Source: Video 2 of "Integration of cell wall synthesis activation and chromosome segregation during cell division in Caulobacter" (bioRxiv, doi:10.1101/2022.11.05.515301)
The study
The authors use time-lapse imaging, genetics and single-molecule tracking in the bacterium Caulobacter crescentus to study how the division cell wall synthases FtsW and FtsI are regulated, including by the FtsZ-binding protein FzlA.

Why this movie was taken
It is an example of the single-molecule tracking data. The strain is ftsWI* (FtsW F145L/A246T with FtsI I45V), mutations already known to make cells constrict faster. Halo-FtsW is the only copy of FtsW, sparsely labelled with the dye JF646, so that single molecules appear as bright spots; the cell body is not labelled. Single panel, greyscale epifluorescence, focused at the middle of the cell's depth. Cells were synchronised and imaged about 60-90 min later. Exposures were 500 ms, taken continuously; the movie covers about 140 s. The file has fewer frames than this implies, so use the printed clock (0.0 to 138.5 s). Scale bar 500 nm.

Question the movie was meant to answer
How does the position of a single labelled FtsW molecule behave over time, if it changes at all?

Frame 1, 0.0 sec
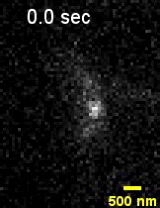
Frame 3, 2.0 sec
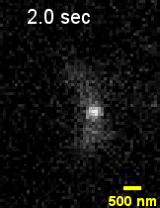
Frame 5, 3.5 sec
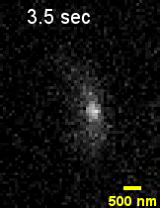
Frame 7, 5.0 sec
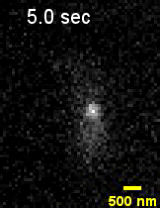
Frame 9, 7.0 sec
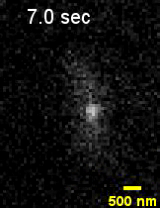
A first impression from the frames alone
The uninterrupted path of about 1.1 µm is far longer than a typical Gram-negative glycan strand. Seen: about 1.1 µm of projected travel with no release. Established: a disaccharide is about 1 nm long, and bulk strands in E. coli average only tens of disaccharides. Inference: if the motion is polymerisation of one strand, FtsW would add roughly 1,000 disaccharides or more at about 10-14 per second. Either it makes very long septal strands that are cut behind it, or it ends and restarts strands without leaving its track, perhaps held by FtsI, existing wall or other divisome proteins. The notes call it processive but do not draw out this mismatch.

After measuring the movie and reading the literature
Long-bound wall enzyme probably turns back
One labelled wall-building molecule stays on the division site for all 138 seconds and covers about 1.1 micrometres, but one of its two turns looks like a reversal, so the path is more likely several runs than one very long sugar chain.

FtsW builds the sugar strands of the division wall. The first reader saw one FtsW molecule travel about 1.1 µm without letting go, and asked how this fits with wall strands that are usually far shorter. What cannot be answered comes first: no inactive enzyme was filmed, no strand was measured, and this is one molecule in one cell.

The length is real. The spot was fitted in 167 of 167 frames, with no gap or jump. Its path along the division axis is 1.04-1.19 µm, depending on smoothing. The cell does not carry it: the cell's own haze stays put while the spot moves over 400 nm.

'Uninterrupted' is the weak word. There are three legs of 288, 421 and 390 nm. Seen from the side, a molecule circling steadily slows as it rounds each edge. At the right turn this one keeps about 10-12 nm/s into and out of a corner. With windows of 18 and 25 s, at most 1 of 60 simulated steady circles looked as sharp; with 12 s the test is undecided. Two results go the other way. A circling molecule that happens to speed up just at the edge fits as well as a reversal, and the left turn is rounded, as an edge would be. So one of two turns is probably a reversal, at about 0.6.

If so, a single strand of 1,000 units is unlikely, since an enzyme cannot extend one strand backwards. If a leg is one strand, it still needs about 290-420 units, and the first run could be about 1 µm if the left turn is a ring edge. The mismatch shrinks but does not vanish. Long travel alone does not show synthesis: wild-type FtsW covers 641 and 482 nm in the two other movies.

The authors plot this very track as three segments, report direction changes, and say that hyperactive complexes polymerise longer stretches of wall. I found no comparison with glycan length in the passages searched. The idea is in print for S. aureus: tracks near 3 µm, proposed to be long strands cut later, with reversals as new strands. B. subtilis runs also end in reversals, and MltG can cut nascent strands into seven-unit pieces.

What is left is a Gram-negative case of a known kind. The useful test would be reversals per stay and strand length in the same strains.

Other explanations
1. One lap round the ring seen from the side (first reader's premise), steady speed at both edges: about 0.05; 0-1 of 60 simulations at the right turn for the wider windows, and a single sinusoid or two-speed circle fits the whole track worse than three lines (BIC 1128, 1032 v 987).
2. Lap with uneven speed or a flattened ring: fits the right turn as well as a kink. About 0.35. Then the mismatch with strand length returns in full.
Mixed case inside the reversal reading: left turn an edge passage, right turn a reversal; the first run would be about 1.07 µm along the wall and the second 0.55 µm, if the turns mark the ring edges.
3. FtsZ or another motor drives some legs. For: FtsZ speed is unresolved in Caulobacter; wild-type tracks are long too. Against: speeds are slow. About 0.2, independent of 1-2.
4. Drift or whole-cell movement: haze does not follow. Under 0.05.
5. Several co-moving dyes or exchange on the track: continuous steps, steady brightness, not excluded. About 0.1.

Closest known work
Nearest: PMC10994846 (passages opened), S. aureus FtsW/PBP1/DivIB. Same: tracks up to about 3 µm in 180 s, proposed to be long glycan strands later cut by hydrolases, and direction switches proposed to be new strands started the other way. Differs: Gram-positive; drugs and catalytic mutants tested; published 2024. What is left as new: only the Gram-negative, hyperactive-mutant case.
PMC10994842 (passages opened): B. subtilis PBP2B; 29% of runs end in direction change; penicillin G and fosfomycin abolish motion. No strand-length argument in the passages read.
PMC9525312 (passages opened): E. coli FtsN/FtsWI run length, run time and direction transitions; no strand-length comparison in the passages read.
PMC8135044 (passages opened): MltG cuts nascent strands to 7 disaccharides.
PMC10931528 (passages opened): says MltG sets glycan length; no mean length found.
PMC10390529 (passages opened): structural model only.
Yang 2021 (two-track E. coli) is cited by the source but was not read.

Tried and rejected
Whole-track sinusoid, sinusoid with drift, two-speed circle: worse than three lines. Four-knot line fit is better still, but residuals are autocorrelated, so extra breaks are not trusted. First turn simulation had a doubled residual and is replaced by a check. Speed-burst edge model: not rejected, ties with the kink. Focus: spot width 156 nm mid-track v 146 nm near the ends, r = -0.25, n = 137; does not separate lap from reversal. Opposite passes lie at different heights, which leans towards a tilted ring, but the order is not one clean ellipse and late drift or tilt is possible. Micro-pauses: residual autocorrelation 0.37-0.61, cause not separable.

